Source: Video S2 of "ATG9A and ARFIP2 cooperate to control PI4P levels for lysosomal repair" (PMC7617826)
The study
The authors damage lysosomes in cultured cells, with the drug LLOMe or with intracellular bacteria, and ask how the membrane protein ATG9A, which travels in small vesicles, and the PI4P-binding protein ARFIP2 behave and whether they matter for lysosomal damage and repair.

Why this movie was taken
It follows up work on fixed cells by looking at ATG9A and lysosomes live. The cells are HEK293A cells in which ARFIP2 was knocked out by CRISPR, transfected with LAMP1-GFP (green, marks the membrane of late endosomes and lysosomes) and mCherry-3xFLAG-ATG9A (magenta, marks ATG9A-carrying membranes); overlap looks white. Single panel, a highly magnified region, Zeiss LSM 880 Airyscan live imaging. No LLOMe treatment is mentioned for this movie. 15 frames; the frame interval is not given and no clock is printed. Scale bar 1 µm, taken from the legend of the matching figure.

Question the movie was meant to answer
How do ATG9A-positive structures and LAMP1-positive compartments behave relative to each other over time in cells lacking ARFIP2?

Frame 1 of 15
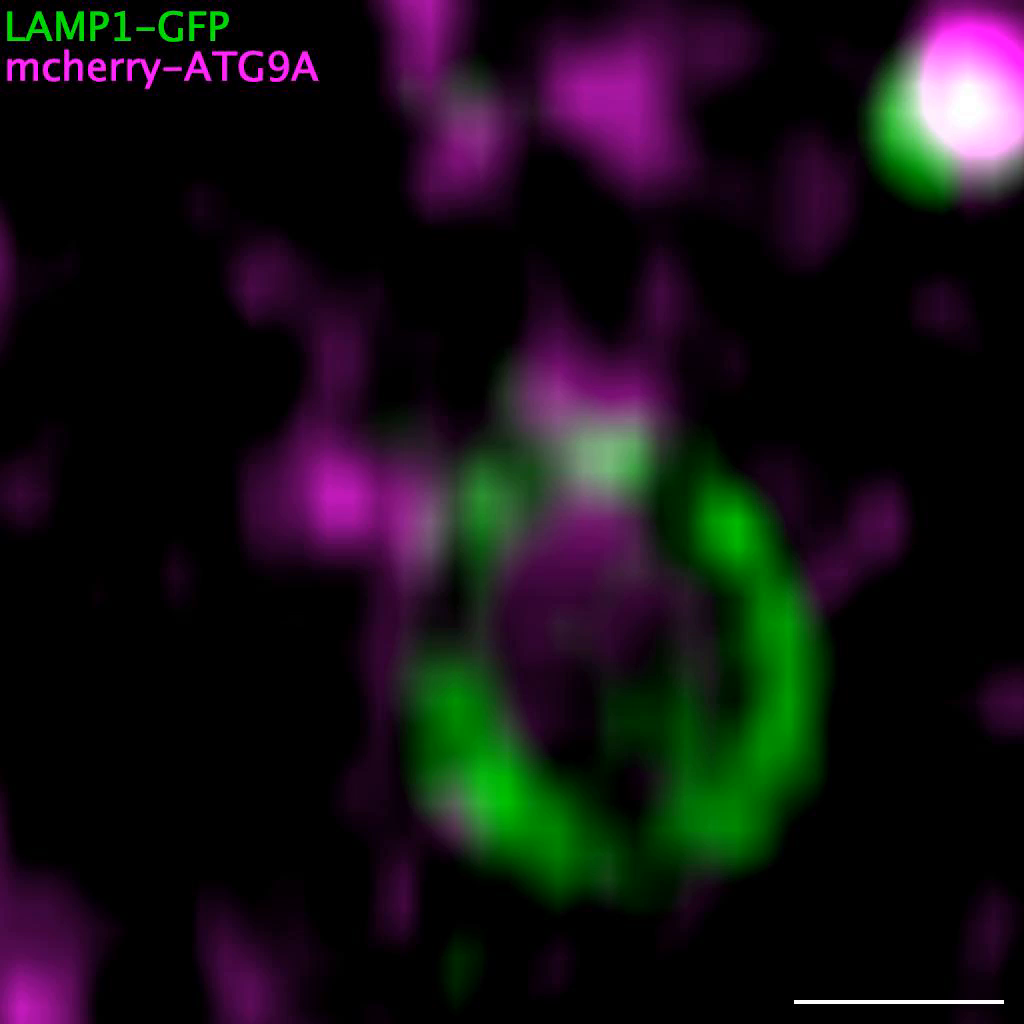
This ARFIP2-knockout cell holds a large late endosome or lysosome, with ATG9A-bearing membranes scattered around it and pressed against one end. LAMP1 is a heavily glycosylated protein that marks the organelle's limiting membrane, so here it outlines a vacuole about 2.0 by 2.4 µm. ATG9A is a lipid scramblase that normally cycles among the Golgi, endosomes and small vesicles. In other work, ATG9A vesicles carry ARFIP2 and two PI4-kinases, and deliver one of them, PI4KIIIβ, to sites of autophagosome formation [PMC6504893]. The other, PI4K2A, makes the PI4P on damaged lysosomes that draws in lipid transport from the ER for repair [PMC13661268]. The experiment asks how the two compartments meet when ARFIP2 is missing.

At this moment the LAMP1 membrane is uneven. A LAMP1-bright patch at one end coincides with the inner edge of the ATG9A membrane there, while the rim beside that patch and along one upper side wall is dim. That suggests close contact, although a vesicle docked there, a patch of ATG9A within the membrane and simple overlap at this resolution would look alike. Weak ATG9A signal and some LAMP1 also lie inside the ring, perhaps internal membranes or membrane just above or below the focal plane. A smaller neighbouring LAMP1 body overlaps strongly with ATG9A, so association varies between organelles. The LAMP1 gaps need not be holes, and one frame cannot show whether ATG9A is arriving, leaving or staying.

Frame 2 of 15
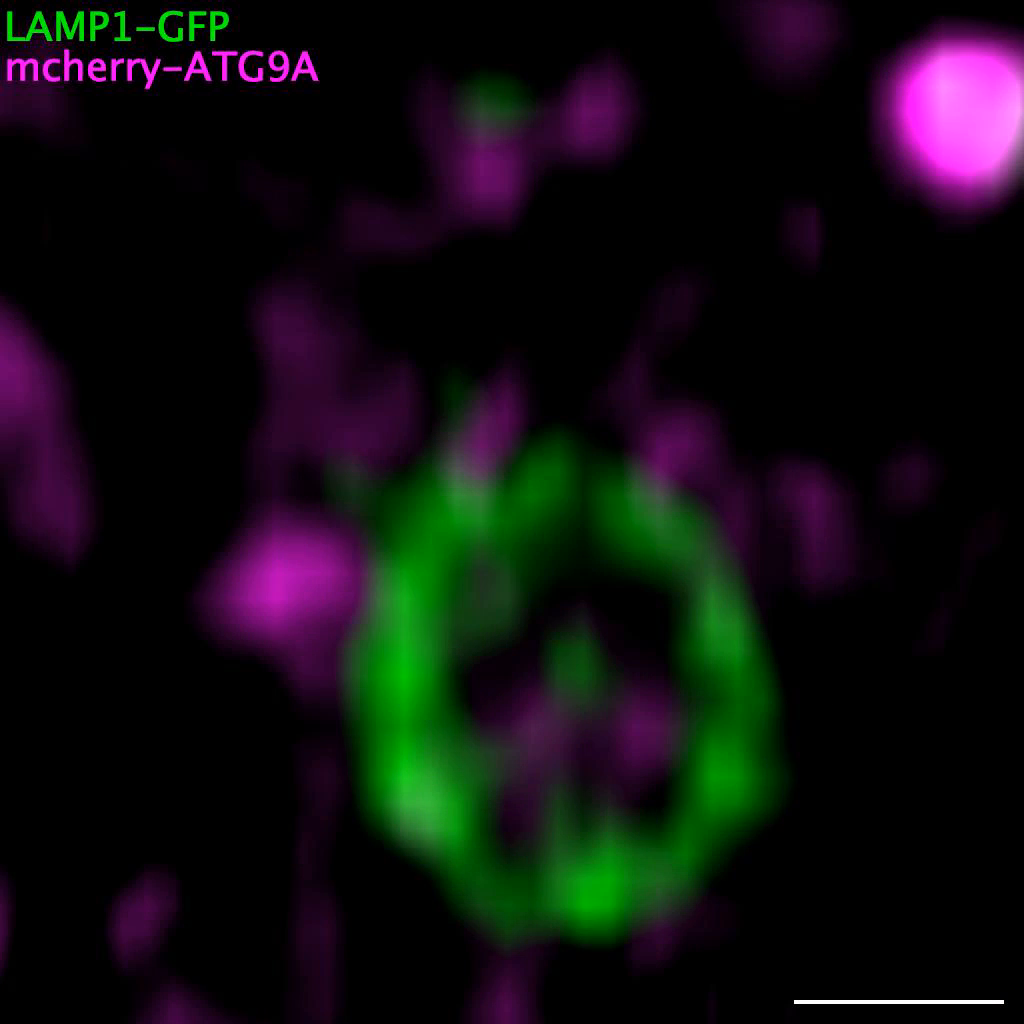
The vacuole keeps its form while the ATG9A membranes around it rearrange, which favours brief, shifting contacts over a stable ATG9A domain at one end. The broad ATG9A patch there is gone. Two smaller ATG9A structures now touch the shoulders of that end, perhaps fragments of the patch or new arrivals. A brighter ATG9A body, probably the one seen beside the vacuole before, now abuts its side wall with little overlap. The vacuole has itself shifted about 0.3 µm toward that side, so the body need not have been recruited.

LAMP1 now traces a nearly continuous outline, so the earlier gaps were not lasting breaks. LAMP1 redistributing within the membrane, or the vacuole tilting through the focal plane, could explain this without repair. Faint LAMP1 and ATG9A spots persist inside but in new positions.

The neighbouring ATG9A body has lost about half of its LAMP1 signal and the LAMP1 crescent beside it, yet what remains within its ATG9A core is about as strong as the vacuole's rim. The two markers therefore stay together in that body; part of the LAMP1 membrane has probably moved or left the focal plane.

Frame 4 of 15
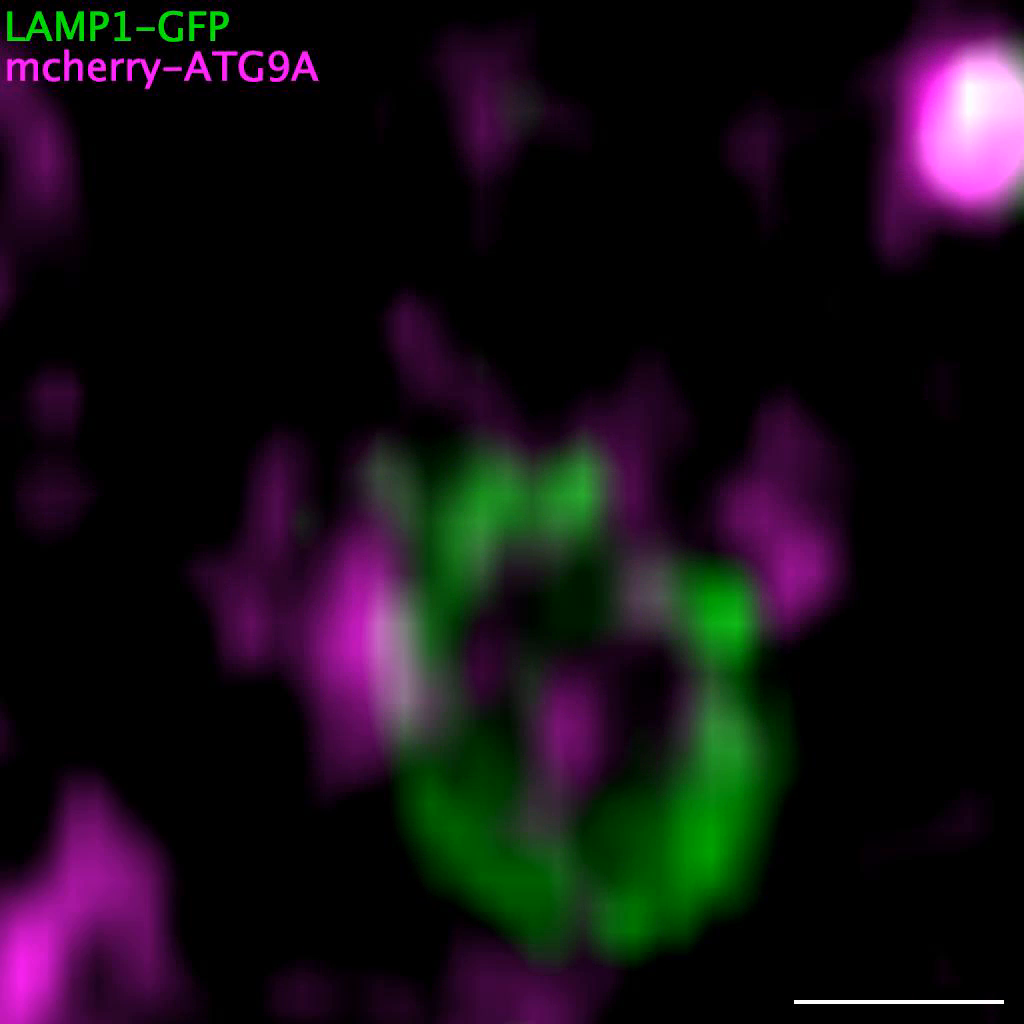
ATG9A membrane now lies along the vacuole's side wall, so at least one contact outlasts the brief encounters I emphasised earlier. The body that abutted this wall with little overlap was followed by a longer ATG9A structure, and ATG9A and LAMP1 now overlap in a strip along the wall, as they already did one frame ago. If it is the same membrane, it is probably flattening or tethering there. Fusion would be expected to spread ATG9A further around the rim, which is not seen, though overlap cannot exclude limited exchange. ATG9A can evidently reach this organelle without ARFIP2.

Opposite, ATG9A membrane remains near the shoulder but shifts outward, while the LAMP1 rim becomes indented and broken there. Membrane remodelling or tilt through the focal plane could explain this; rupture is not shown. An ATG9A spot persists inside, perhaps on internal membrane or in an infolding.

The bright neighbouring body, which kept LAMP1 throughout, now shows a stronger LAMP1 patch toward one side of its ATG9A core, as if LAMP1-rich membrane has moved back into the section.

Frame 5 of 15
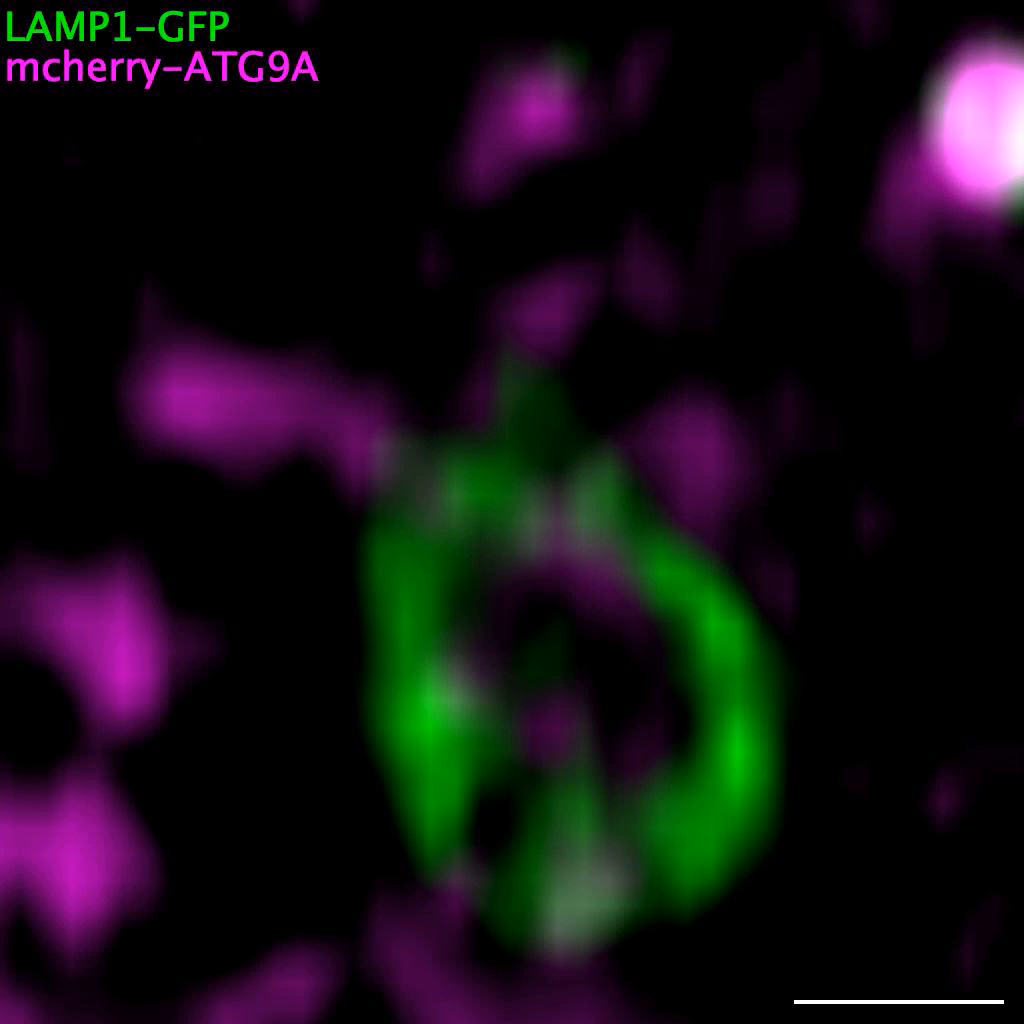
The ATG9A membrane that lay along the side wall has let go, or moved out of the focal plane, and the overlapping strip has gone with it. ATG9A had been beside this wall for three frames, abutting it in frame 2 and overlapping it in frames 3 and 4. The LAMP1 wall there is now continuous and nearly free of ATG9A, with only a small overlap on its inner face. The wall itself stayed in place to within about 0.1 µm, so the ATG9A membrane left the vacuole and not the reverse. This favours a reversible apposition over fusion.

An elongated ATG9A structure now touches the shoulder above by one tip, perhaps the same membrane swung round or a tubule arriving; one frame step cannot tell which. ATG9A contacts therefore keep forming and dissolving without ARFIP2.

The opposite LAMP1 rim has become smooth again, so its indentation was transient and no evidence of rupture. At the base, LAMP1 now extends inward with some ATG9A overlap, possibly an infolding or adjoining membrane. The bright neighbouring body keeps its strong overlap, supporting a more stable association there.

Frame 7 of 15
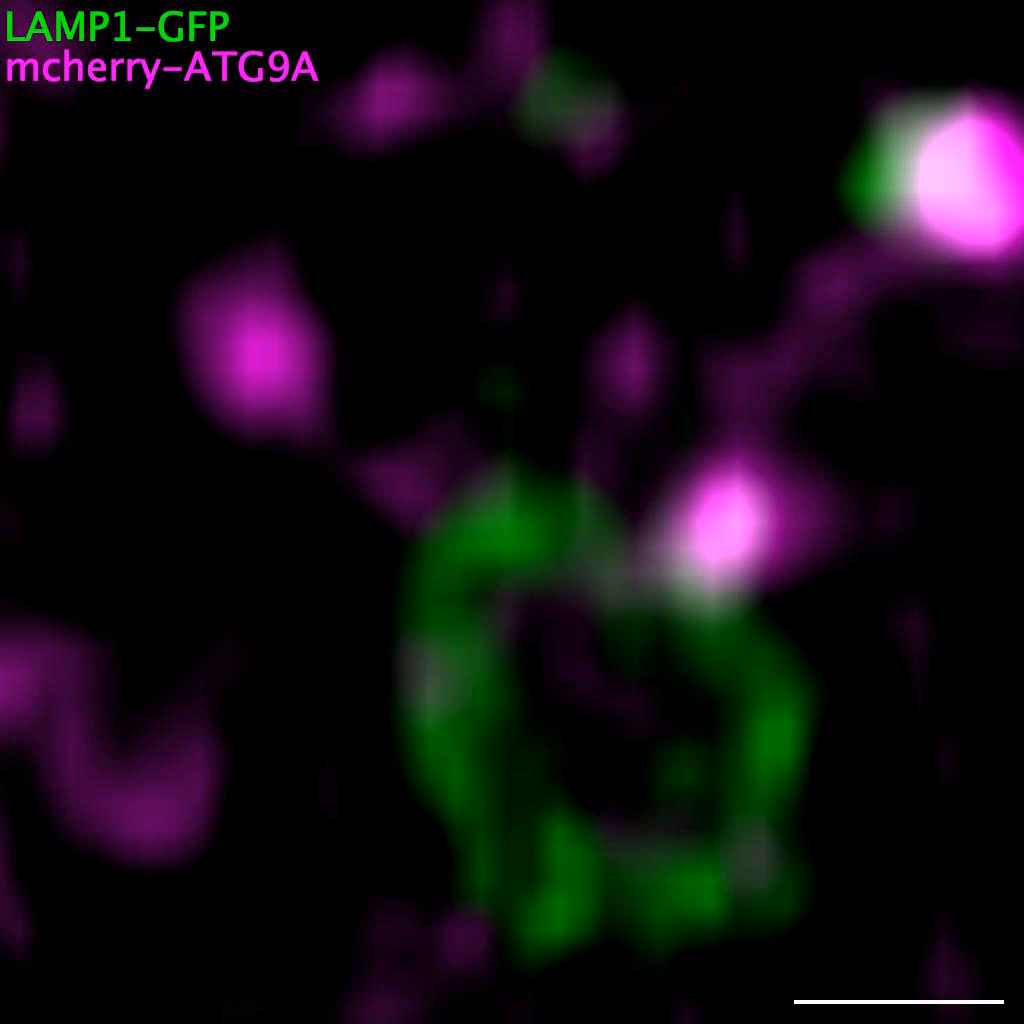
A compact, ATG9A-rich body now sits on the vacuole's shoulder, so a new contact has formed without ARFIP2 as others dissolve. Weak ATG9A membrane lay along the shoulder one frame earlier, then gave way to this much brighter spot. A thin ATG9A strand, absent one frame ago, now runs without a break for about 1.7 µm from the bright neighbour to the new body. A carrier or tubule may therefore have come along that route, though clustering of local membrane or entry into focus would look similar, and the LAMP1 rim dims all round the vacuole in the same step. The inner half of the body coincides with a LAMP1-bright lobe of the shoulder, beside a notch in the rim. This fits docking on a bulging piece of vacuole membrane, or a carrier that holds LAMP1 itself. ATG9A does not spread along the rim, so fusion is not shown.

One frame earlier, ATG9A spanned the vacuole from wall to wall and overlapped LAMP1 strongly on both opposite walls; both patches then mostly faded. Such speed favours membrane passing above or below over stable internal membrane. The elongated structure at the opposite shoulder withdrew within one frame; the rounded ATG9A body now nearby may be the same membrane.

In the bright neighbour, LAMP1 now protrudes beside the ATG9A core, suggesting adjoining domains or compartments, though movement between channel exposures could offset them.

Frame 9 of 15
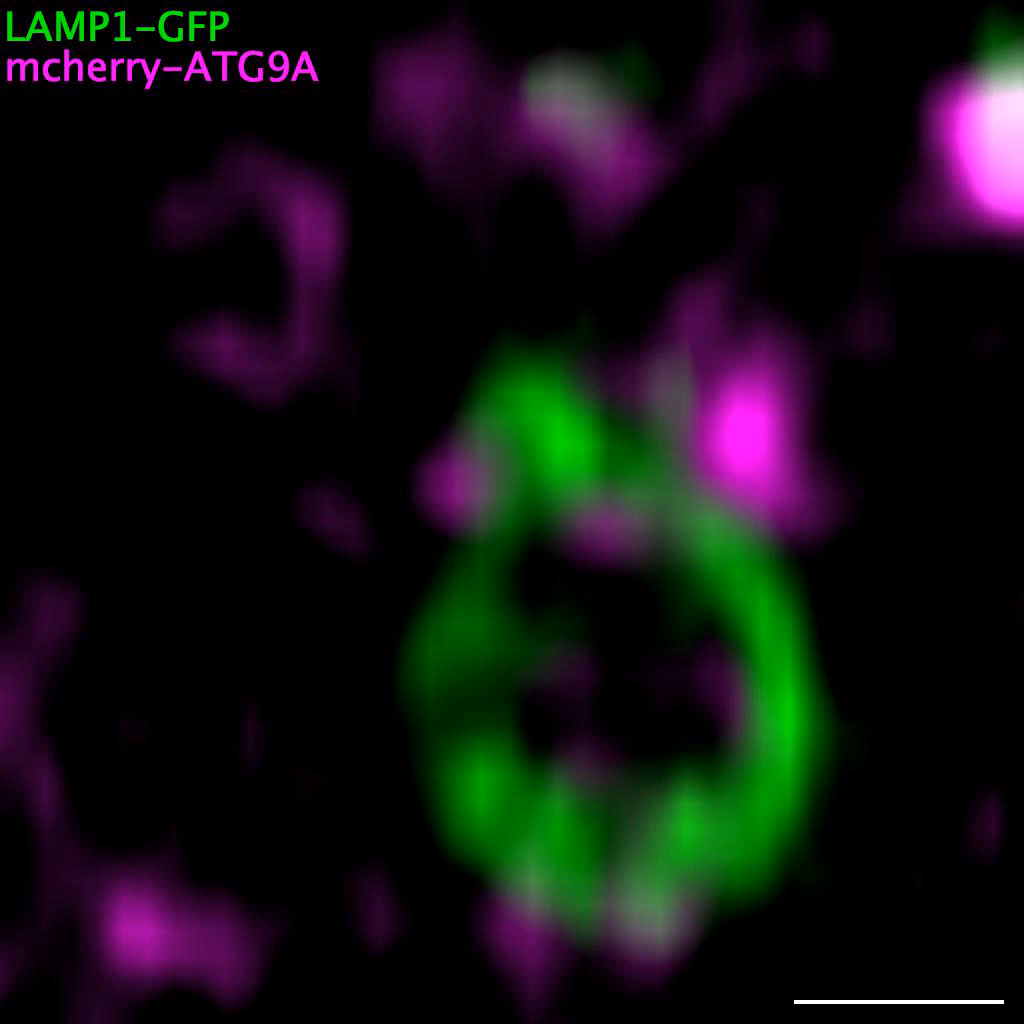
The compact ATG9A body stays at the vacuole's shoulder, making this a longer-lived contact than the tip contact opposite, yet it loses most of its overlap with LAMP1. One frame ago a short LAMP1 nub stuck out from the rim into the body. Now the body is elongated and almost purely ATG9A, with only a thin LAMP1 spike beside it and a continuous LAMP1 rim beneath. The nub may have withdrawn, or detached and left the focal plane; motion between channel exposures could also have altered the overlap. Either way, ATG9A and LAMP1 separate here, which favours docking of a separate compartment over merging.

The vacuole's apex has drawn out into a LAMP1-rich knob, with small ATG9A patches at its base. It may be a budding tubule or an adjoining LAMP1 vesicle; fission is not shown.

The ATG9A strand between the bright neighbour and the docked body weakened and then broke, so any link between them through a tubule or vesicle chain lasted about two frames. In that neighbour, LAMP1 changes sides around the ATG9A core, consistent with adjoining parts turning, or with movement between exposures.

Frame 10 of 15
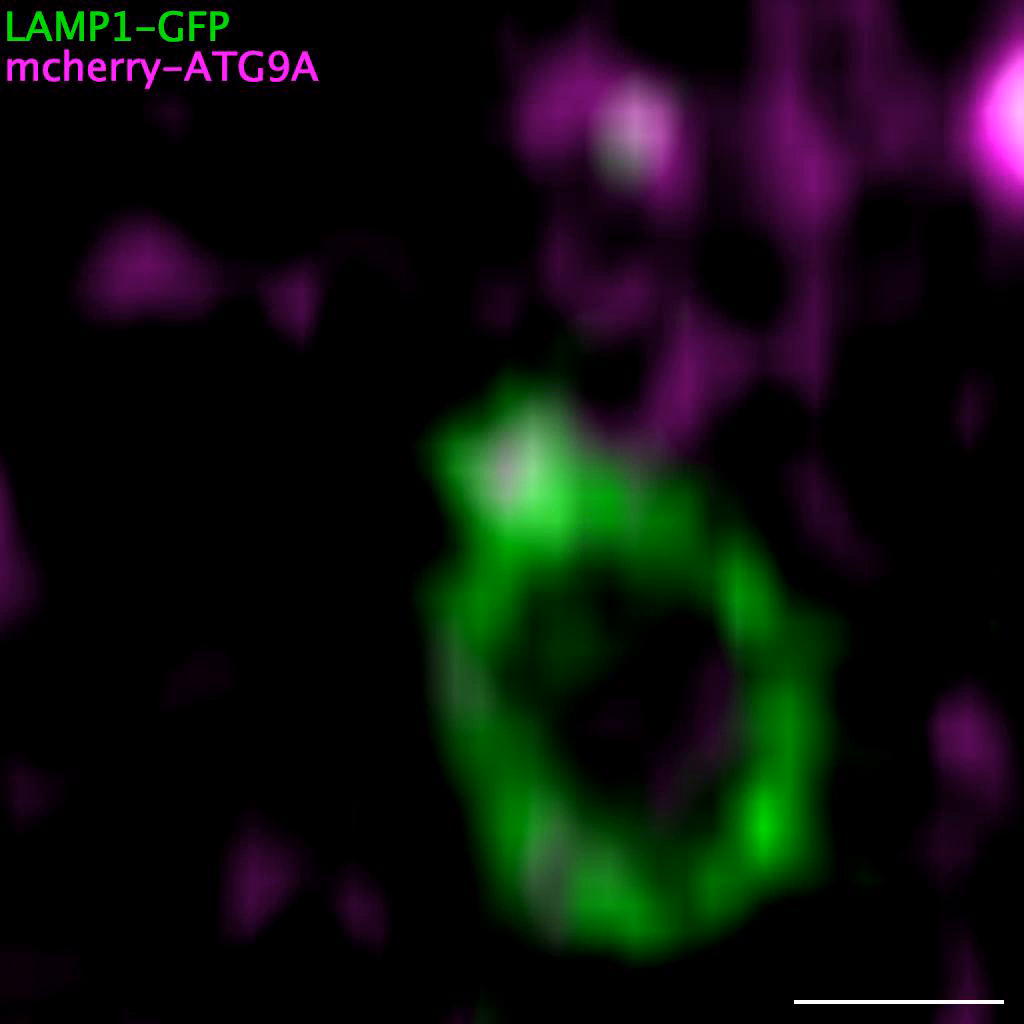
The vacuole has lost its docked ATG9A body within one frame, so even this longer contact, held from about frame 7, proves reversible without ARFIP2. Weaker ATG9A strands now run from the area beyond the vacuole to its rim, one ending there with slight overlap. The body may have unravelled into tubules or a string of vesicles, or moved out of focus while other membrane came in. ATG9A structures elsewhere rearranged in the same step, so a focal change is plausible. The rim beneath the former dock stays mostly LAMP1, which gives no support to the body having fused and spread its ATG9A into it.

The LAMP1 knob remains joined to the vacuole but is shorter, so it has not visibly pinched off. ATG9A now overlaps it in a bright spot, whereas ATG9A had only flanked its base. Those flanking patches may have converged on the knob, or an ATG9A carrier may lie over it; incorporation into its membrane remains unproven.

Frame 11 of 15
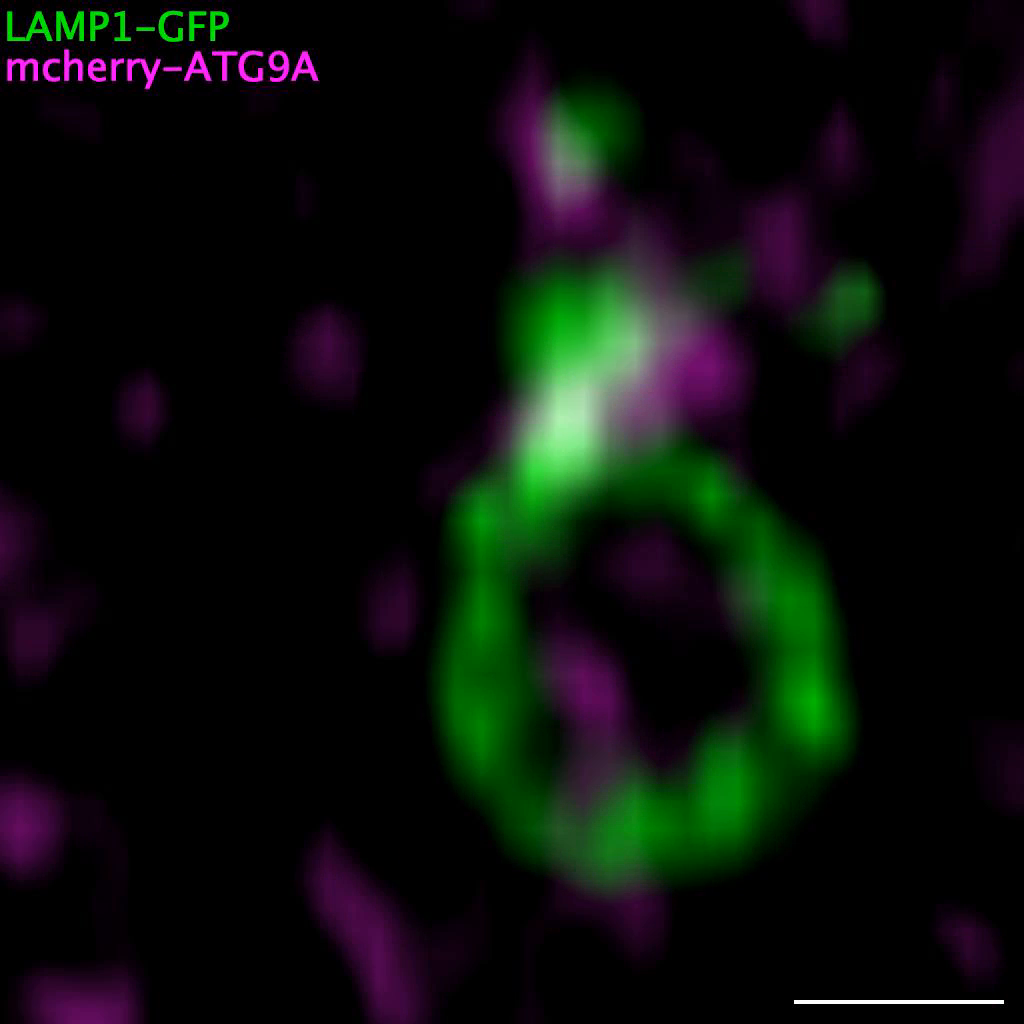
The vacuole's LAMP1-rich apex now extends into a projection about 0.9 µm long, so the knob that shortened one frame ago has regrown or been joined by another LAMP1 compartment. Its outer end, about 0.8 µm wide, and narrower neck, about 0.6 µm, fit a tubule being drawn out, perhaps by motor pulling, but equally a separate late endosome docking. The projection's tip now lies within about 0.2 µm of a small LAMP1- and ATG9A-bearing vesicle that has sat beyond the apex in most frames. That vesicle has hardly moved; the vacuole and its projection advanced toward it. One further LAMP1 spot appears nearby in this step, so an incoming vesicle or a focal shift is plausible; neither fission nor fusion is shown.

ATG9A overlaps LAMP1 most strongly at the neck and along one flank, where an ATG9A-rich body adjoins it. The overlap at the apex has thus lasted two frames while the surrounding ATG9A strands rearranged or faded. The rest of the rim remains mostly LAMP1, which argues for local contact over spreading through the vacuole membrane.

Inside the outline, an ATG9A strand now reaches the base, again possibly membrane passing above or below.

